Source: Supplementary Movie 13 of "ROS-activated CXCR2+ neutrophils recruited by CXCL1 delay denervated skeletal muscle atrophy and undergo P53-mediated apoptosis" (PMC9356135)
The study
The authors cut the sciatic nerve on one side in adult male mice, so that the gastrocnemius (calf) muscle loses its nerve supply without being wounded itself, and use spinning-disk confocal intravital microscopy of the exposed muscle under isoflurane to study neutrophils and blood vessels at set times afterwards.

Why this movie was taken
It belongs to a series filming the muscle's blood vessels from 0 h to 14 days after denervation; this one is 1 day after (printed label "Den-1d"). The mice are apparently wild-type C57BL/6. Green is FITC-albumin, a fluorescent protein tracer injected into the bloodstream after denervation. Only green signal is evident in the two frames seen; no neutrophil label is evident. Single panel; scale bar 20 µm. Frame interval and total duration are not stated. A small blue arrow is drawn on the image; its meaning is not explained for this movie.

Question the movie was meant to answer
Where is the injected albumin in the muscle 1 day after denervation, and how does the signal behave over time inside and outside the vessels?

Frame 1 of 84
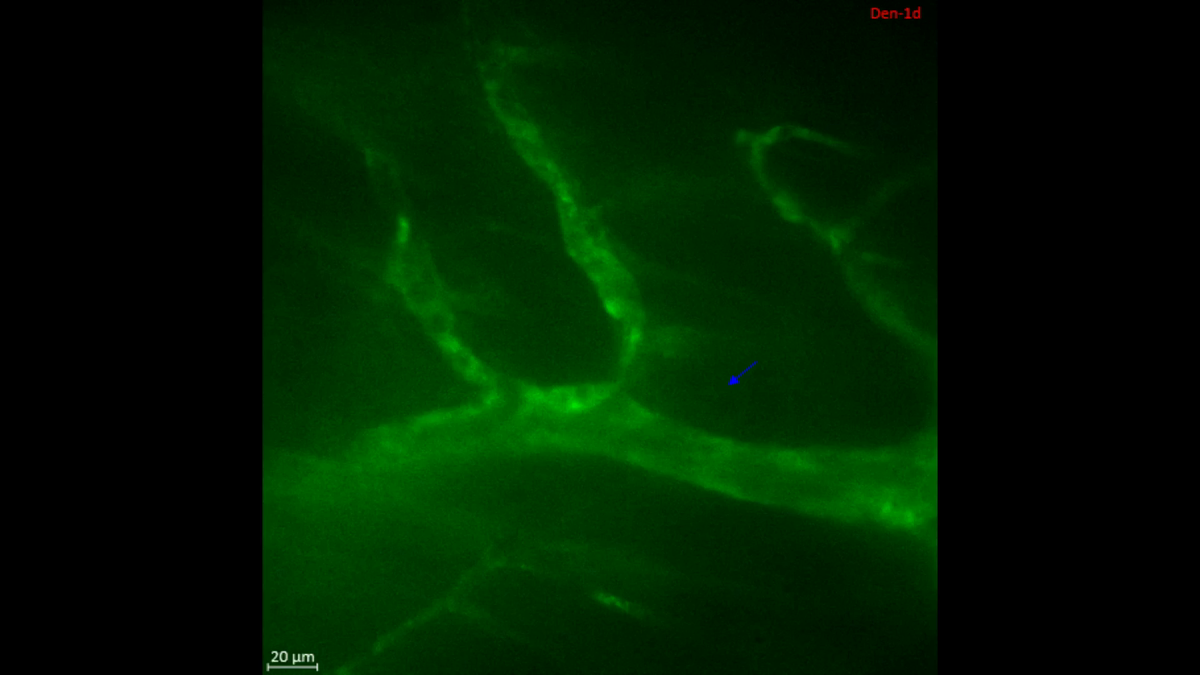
The microvessels of a denervated calf muscle are carrying FITC-albumin, which marks plasma and tests how well their walls hold protein. A vessel roughly 25 µm wide joins two branches of about 10-15 µm, and finer, capillary-sized vessels lie nearby. The wide vessel is probably a venule, though one frame gives no flow direction to confirm it. Endothelial cells line these vessels; in healthy muscle their continuous junctions let water and small solutes through but keep most albumin in the blood, with a little crossing by vesicles and small gaps. In other inflamed tissues, venules are where junctions loosen most readily and neutrophils exit. Cutting the sciatic nerve removes the muscle's motor, sensory and sympathetic supply without wounding it, so the movie asks whether nerve loss alone makes the vessels leak.

One day on, most tracer is still associated with vessels, and the muscle between them, including where the arrow points, is dark. Bright patches along the margins of the wide vessel and its branches suggest albumin held at or taken up by endothelial or perivascular cells, although uneven plasma between blood cells could contribute. Faint haze beside some vessels could be escaped albumin or out-of-focus vessels; only change over time can help separate these.

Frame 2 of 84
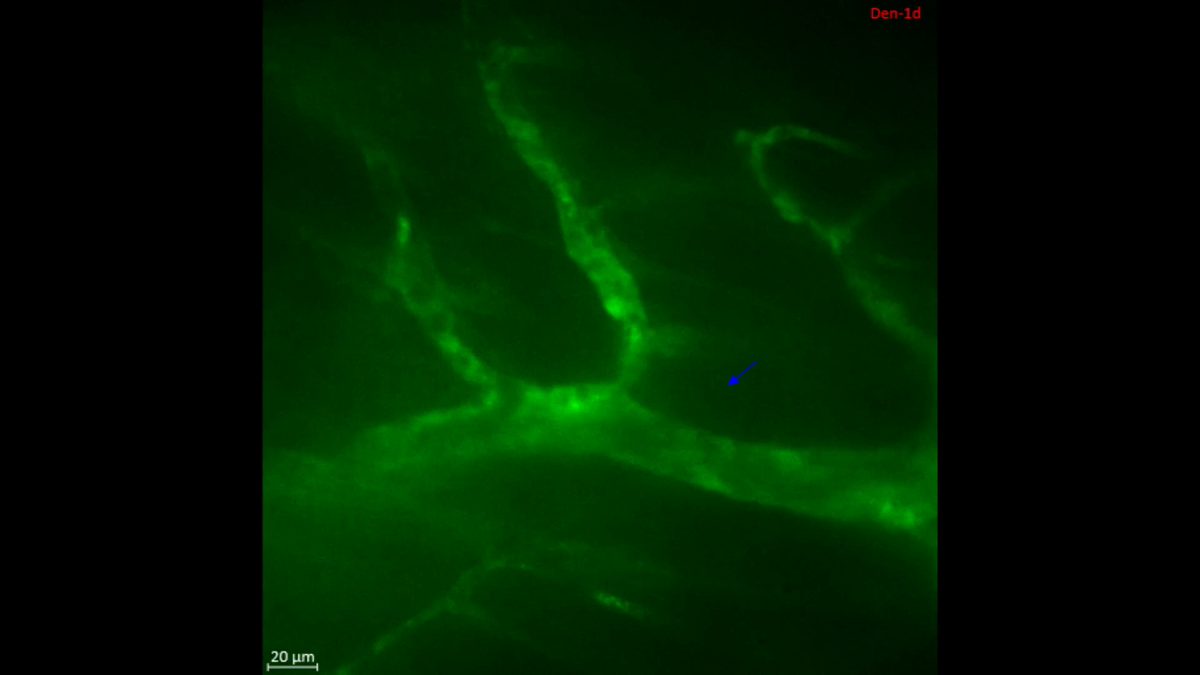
The vessel walls are still holding most of the albumin, and the muscle between them stays dark, including beside the arrow, so no new leak opens over this interval. The brightest patches in both branches and at the junction keep their positions. Flowing plasma gaps between blood cells would normally rearrange, so this favours albumin bound to or taken up by cells of the wall, unless flow is very slow or the frames are very close together.

Rounded dark spots about 4-8 µm across, outlined by tracer in the left branch, also stay put. They could be nuclei of albumin-loaded wall cells or unlabelled leukocytes stuck to the endothelium; without a cell marker these cannot be told apart.

The junction, the neck and the lower part of the middle branch become brighter and fuller, and the compact cluster low in that branch gains about a fifth. The left branch and the upper part of the hairpin capillary beyond the arrow do not change with them. So local a change suggests plasma replacing blood cells in one branch better than a shift of the whole muscle, sudden albumin uptake or vessel widening. The haze beside that branch does not clearly spread.

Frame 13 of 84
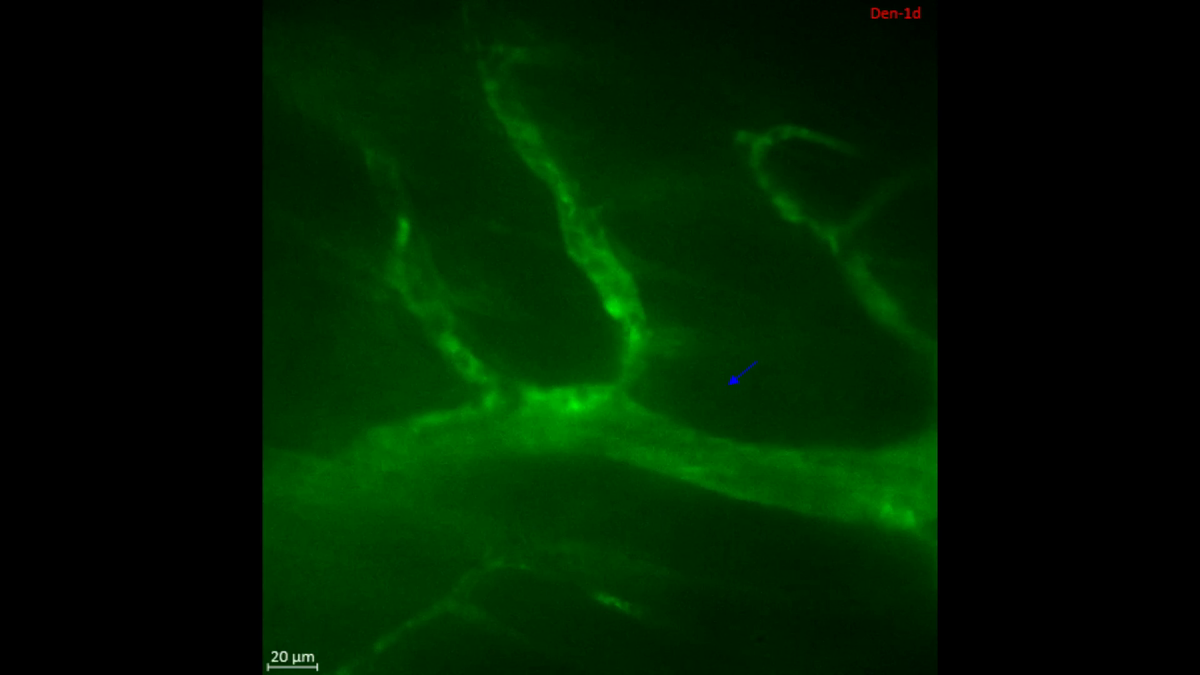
Blood is moving through the wide vessel while its wall keeps albumin inside. In the limb below the arrow, tracer patches appear, vanish and re-form as lengthwise streaks, as expected when plasma gaps shift between unlabelled blood cells. The changes are too fast between frames to give flow direction, so venule remains a probable identity.

This flow sharpens the earlier reading: some marginal patches in this limb were passing plasma, whereas the bright clusters at the junction and at the limb's far lower edge persist, so they are probably albumin held on or inside wall cells. The rounded dark spots in the left branch also remain, fitting nuclei or firmly stuck leukocytes better than circulating cells.

The hairpin capillary beyond the arrow runs far more slowly. A narrow dark gap in the thread past its bend, such as one blood cell would leave, moves only about 3 µm toward the bend in the whole interval. The muscle around the arrow stays dark and the haze beside the middle branch does not spread, so no progressive leak is detectable here.

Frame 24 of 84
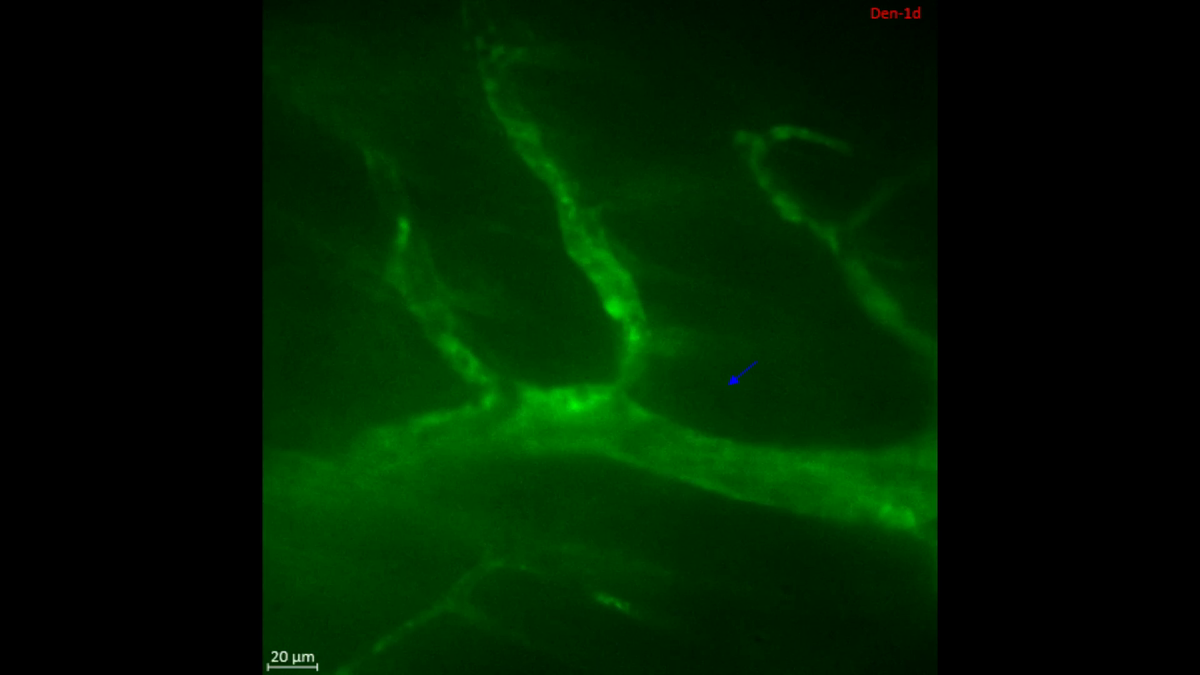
The denervated muscle's microvessels stay perfused, at very different speeds, and still keep most of their albumin inside. In the wide vessel's limb below the arrow, plasma patches keep re-forming from frame to frame, the pattern expected of blood cells streaming past. In the hairpin capillary, the narrow dark gap creeps about 4 µm farther toward the bend and opens into a clear break, while the thread behind it brightens and the bend ahead dims. Something that excludes the tracer is moving slowly along the narrow lumen, probably a nearly stalled red cell or leukocyte; a crawling leukocyte would look the same without a label. A slow focus drift could dim the bend but would not carry the gap steadily along the vessel.

The bright clusters at the junction and in the middle branch hold their places despite nearby flow, which strengthens the case for albumin held on or in wall cells. They do not clearly grow, so no further uptake is detectable. The haze beside the middle branch keeps its extent and the muscle at the arrow remains dark. A slow, small leak could still be missed over this unknown interval.

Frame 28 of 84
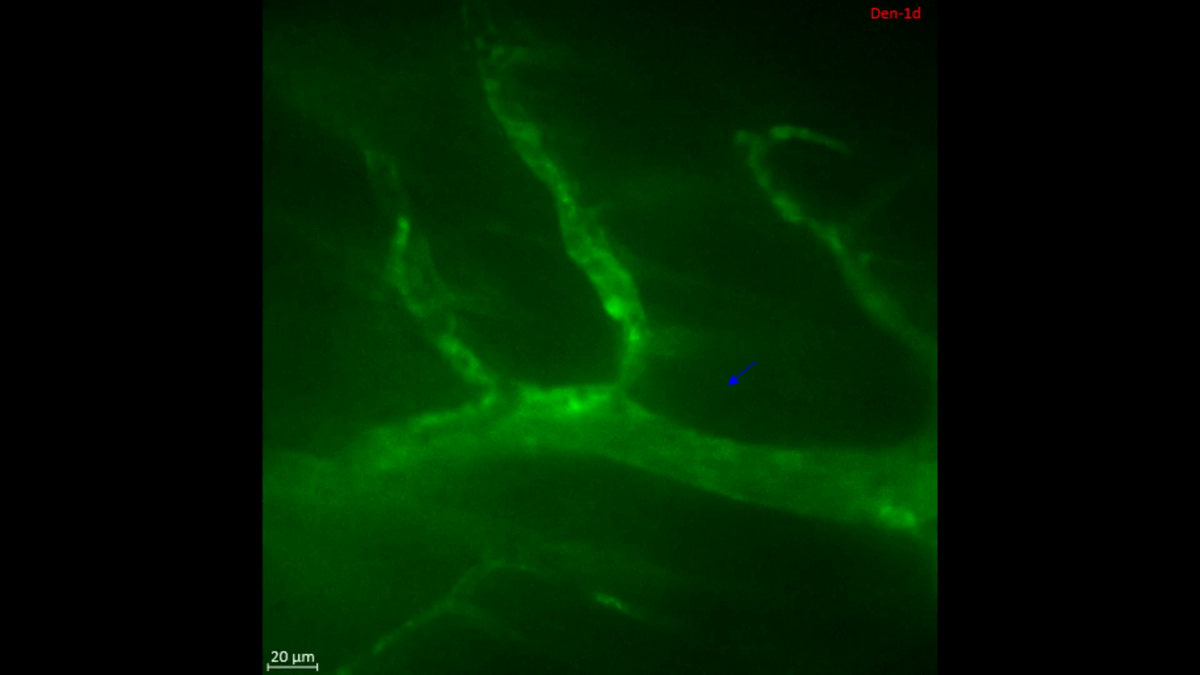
The lower part of the hairpin capillary is now clearly perfused, with plasma and cells passing through in alternation. Its lower segment, past the side branch, loses nearly all its albumin signal, refills first as a plasma slug with a blunt end, then fills along its length. Red cells exclude the tracer, so a train of them probably occupied the lumen before plasma followed. The slug's extension suggests flow away from the hairpin bend, but sparse sampling leaves that tentative. The stretch between the bend and the side branch stays filled throughout, and the side branch dims in the same frame as the lower segment, so these cells probably came in through the side branch.

Near the bend, the dark break advances less than 1 µm while plasma turns over downstream. A nearly stalled cell fits this, with the side branch supplying the moving blood below it.

The capillary dims without leaving albumin beside it, showing that this signal was inside the lumen. The wide vessel's limb dims by about an eighth at the end as its streaks shift. Its wall-associated clusters hold and the muscle at the arrow stays dark, so no new leak is detectable.

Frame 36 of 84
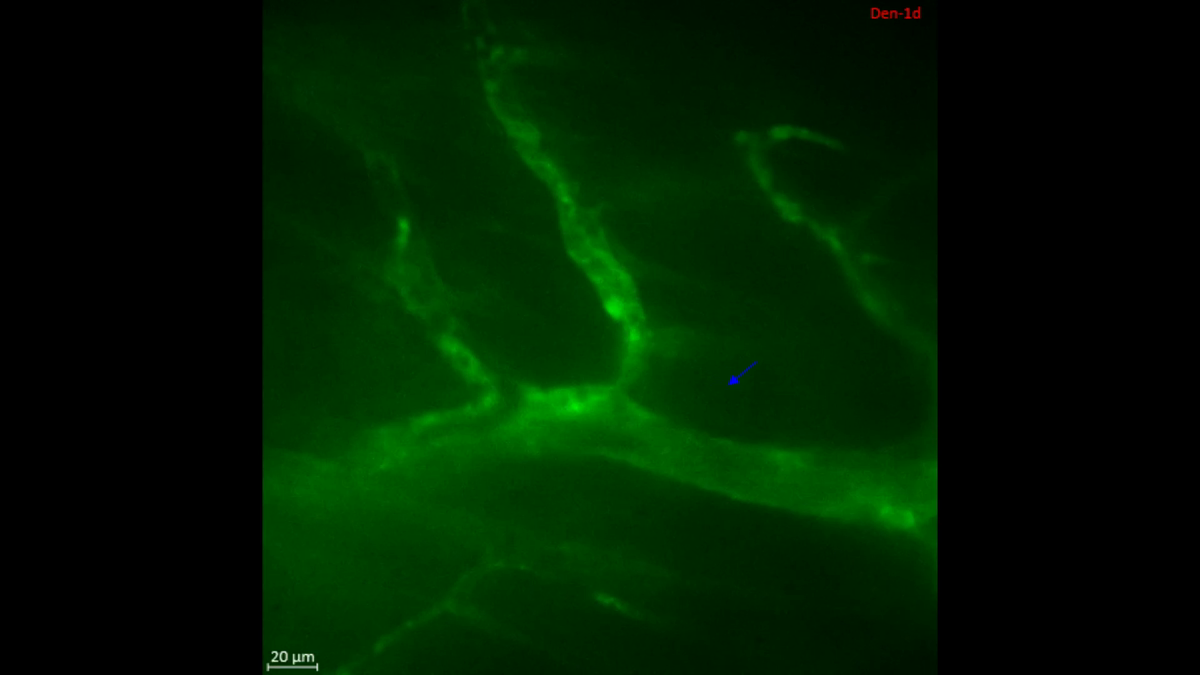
The venule-like vessel still carries blood, probably with more red cells and less plasma than before, and shows no sign of a leak building up. Its limb below the arrow stays as dim as it had just become. For one frame (30) its streaks give way to a mottle of dark spots about 5 µm across, as packed blood cells would look if flow briefly slowed enough for the exposure to resolve them. Later, near the left branch's mouth, a dark lengthwise band becomes clearer between brighter strips of plasma. A stream of red cells excluding the tracer would probably look like this where branch blood joins the main vessel without mixing at once, as laminar flow allows, but a slight focus shift could also sharpen it.

One patch along the upper margin of the limb keeps its place while fainter streaks around it change. My account of this limb's patches as mostly passing plasma was therefore too broad: this one is probably albumin held on or in a wall cell.

The dark gap near the hairpin bend advances less than 1 µm, so the cell there is still nearly stalled. The haze beside the middle branch keeps its level and the muscle does not brighten, so no escaped albumin is accumulating.

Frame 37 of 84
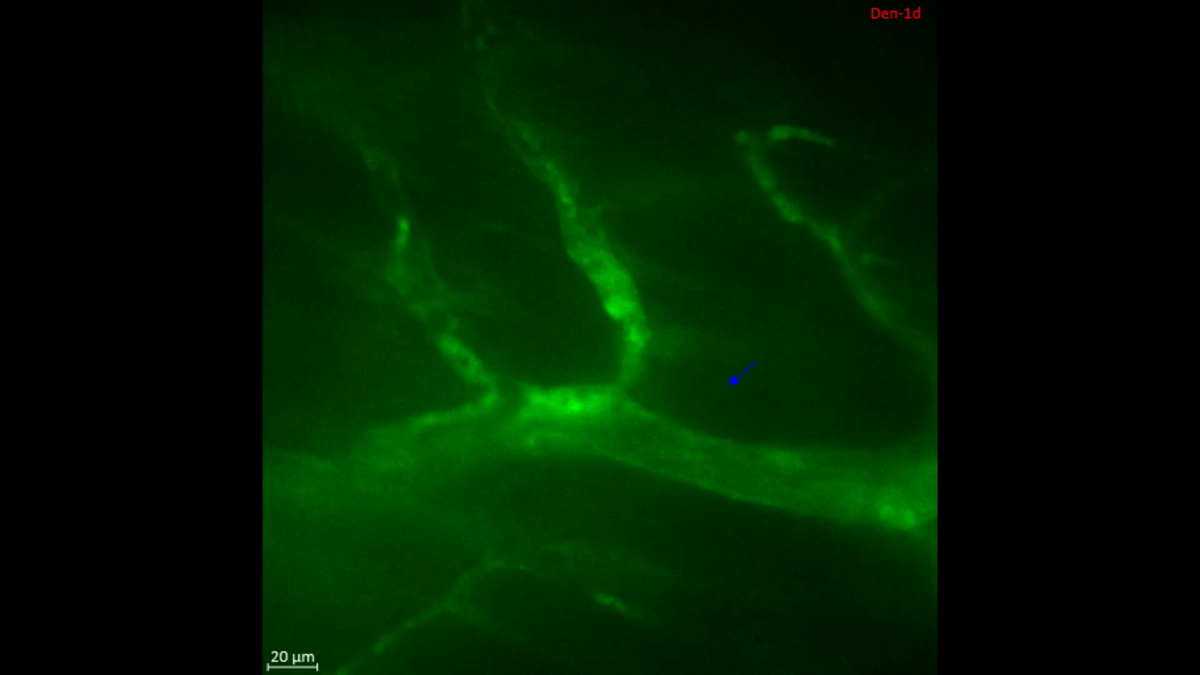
The vessels still retain their albumin while the contents of the middle branch shift. Its upper part loses about a fifth of its signal and thins to a faint outline, while its lower part and the junction look brighter and fuller. Plasma pushed down the branch toward the wide vessel ahead of arriving blood cells would give this pattern. The thread past the hairpin bend shortens from its far end in the same frame, as cells entering that capillary would do. Neither vessel moves sideways. Smaller changes in the left branch and in the wide vessel's far limb leave room for a slight shift of focus, perhaps with breathing, alongside the exchange of contents. Albumin uptake or vessel widening would not be this abrupt.

The dark band near the left branch's mouth becomes indistinct again, so my red-cell stream there is less secure and focus may explain much of it. The rounded dark spot in the left branch and the clusters at the junction and lower middle branch keep their positions, consistent with wall-associated cells. The muscle at the arrow stays dark, and the haze beside the middle branch does not spread.

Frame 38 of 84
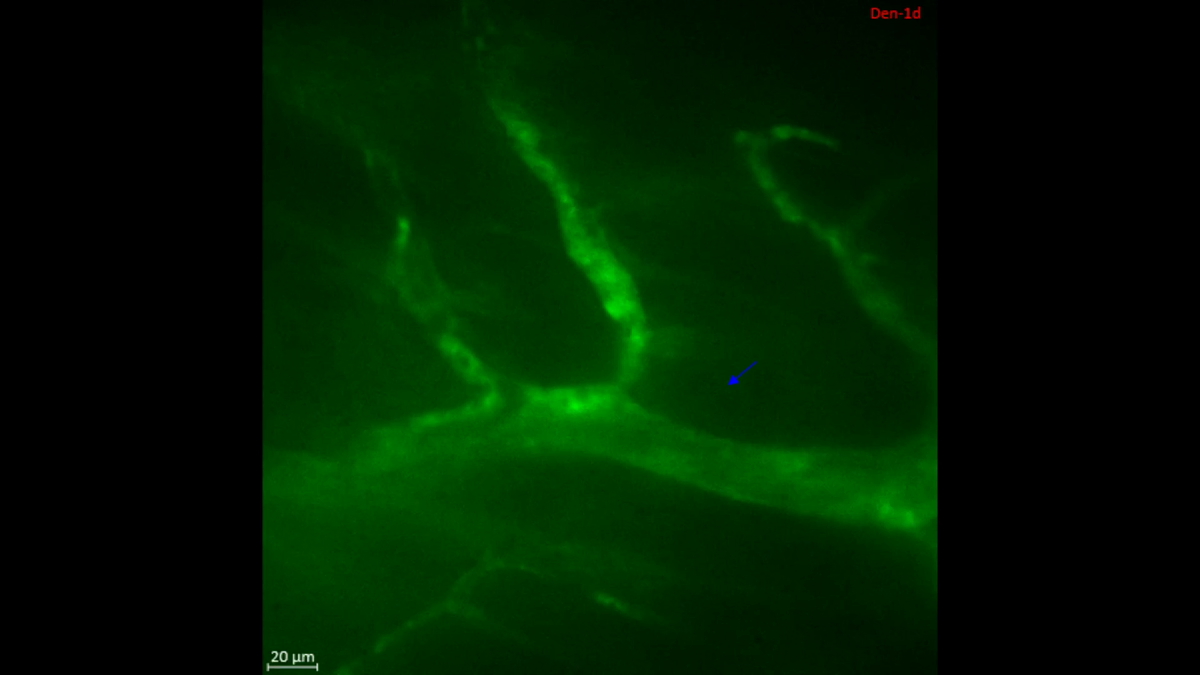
The middle branch has not lost its albumin: its upper part, a faint outline one frame ago, is again filled with patchy tracer, its lower part brightens by a further tenth, and the junction with the wide vessel dims slightly. Recovery this fast rules against wall cells taking up or releasing protein. The left branch, the fine vessels beneath the wide vessel and the hairpin capillary's arm hardly change in this step. A change confined to one branch fits a run of blood cells passing through, with plasma behind it, better than a tilt of the muscle. The hairpin capillary's lower segment looks broader and its side branch reappears faintly, probably as they refill with plasma. The thread past the bend stays about as short as before, so its shortening did not reverse with the branch and is a separate event.

The brightest cluster in the lower middle branch and the ring around the left branch's dark spot hold their places, as wall-associated cells would. The haze beside the middle branch does not spread and the muscle at the arrow stays dark, so the refilled branch shows no detectable leak.

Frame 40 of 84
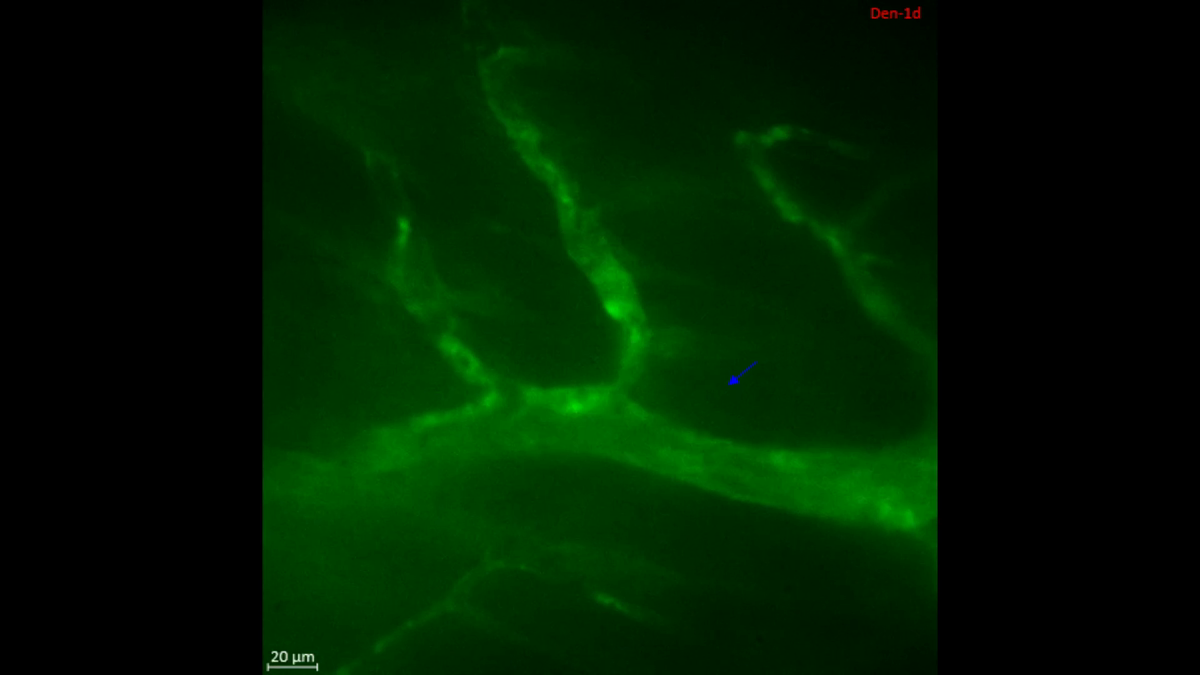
Blood cells are probably moving through two vessels that still hold their albumin. Frame 39 repeats frame 38, so the whole change falls in one step. The middle branch's lower stretch loses about a quarter of its signal, and a thin, hooked continuation appears beyond its usual narrow end, so the branch connects to a capillary rather than stopping there. In the hairpin capillary, a dark stretch about 15 µm long now occupies the far part of the thread, while tracer ahead of it bridges most of the old dark break. Cells entering from the far end and pushing plasma ahead of them toward the bend would do this. A fixed out-of-focus stretch no longer explains the break well. The left branch and the fine vessels beneath the wide vessel do not change, which argues against another tilt of the muscle.

The compact cluster low in the middle branch stays bright as the tracer above it dims, strengthening the case for albumin held on or in a wall cell. The haze beside it does not spread and the muscle at the arrow stays dark, so no leak is detectable.

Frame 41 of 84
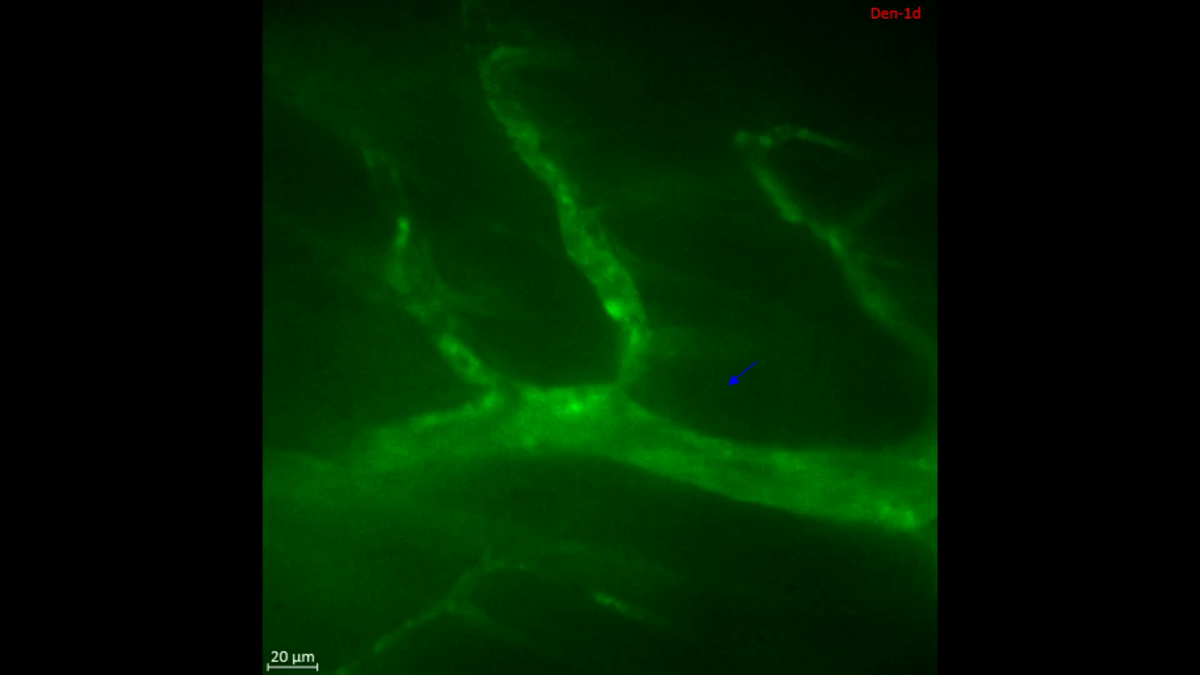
Blood cells and plasma are probably moving down the middle branch toward the wide vessel, inside walls that still hold their albumin. The dim zone in the lower branch shifts about 14 µm toward the compact cluster, leaving mottled tracer around dark spots of roughly 6 µm, about the size of blood cells, while the wide vessel's lumen fills with tracer across the junction. The vessel outlines barely move. A branch emptying into the wide vessel would make that vessel a venule, but one step is thin evidence and the neck between them shows no passing slug.

In the hairpin capillary, the dark stretch in the thread also advances, by about 10 µm toward the bend. The bridging tracer ahead breaks into small beads and the thread behind refills, as plasma between single-file cells would. A feature that travels along its lumen is better explained by flow than by focus.

The compact cluster stays in place as the surrounding tracer changes, again favouring wall-associated albumin. The haze beside this branch does not spread and the muscle at the arrow stays dark, so no leak is detectable.

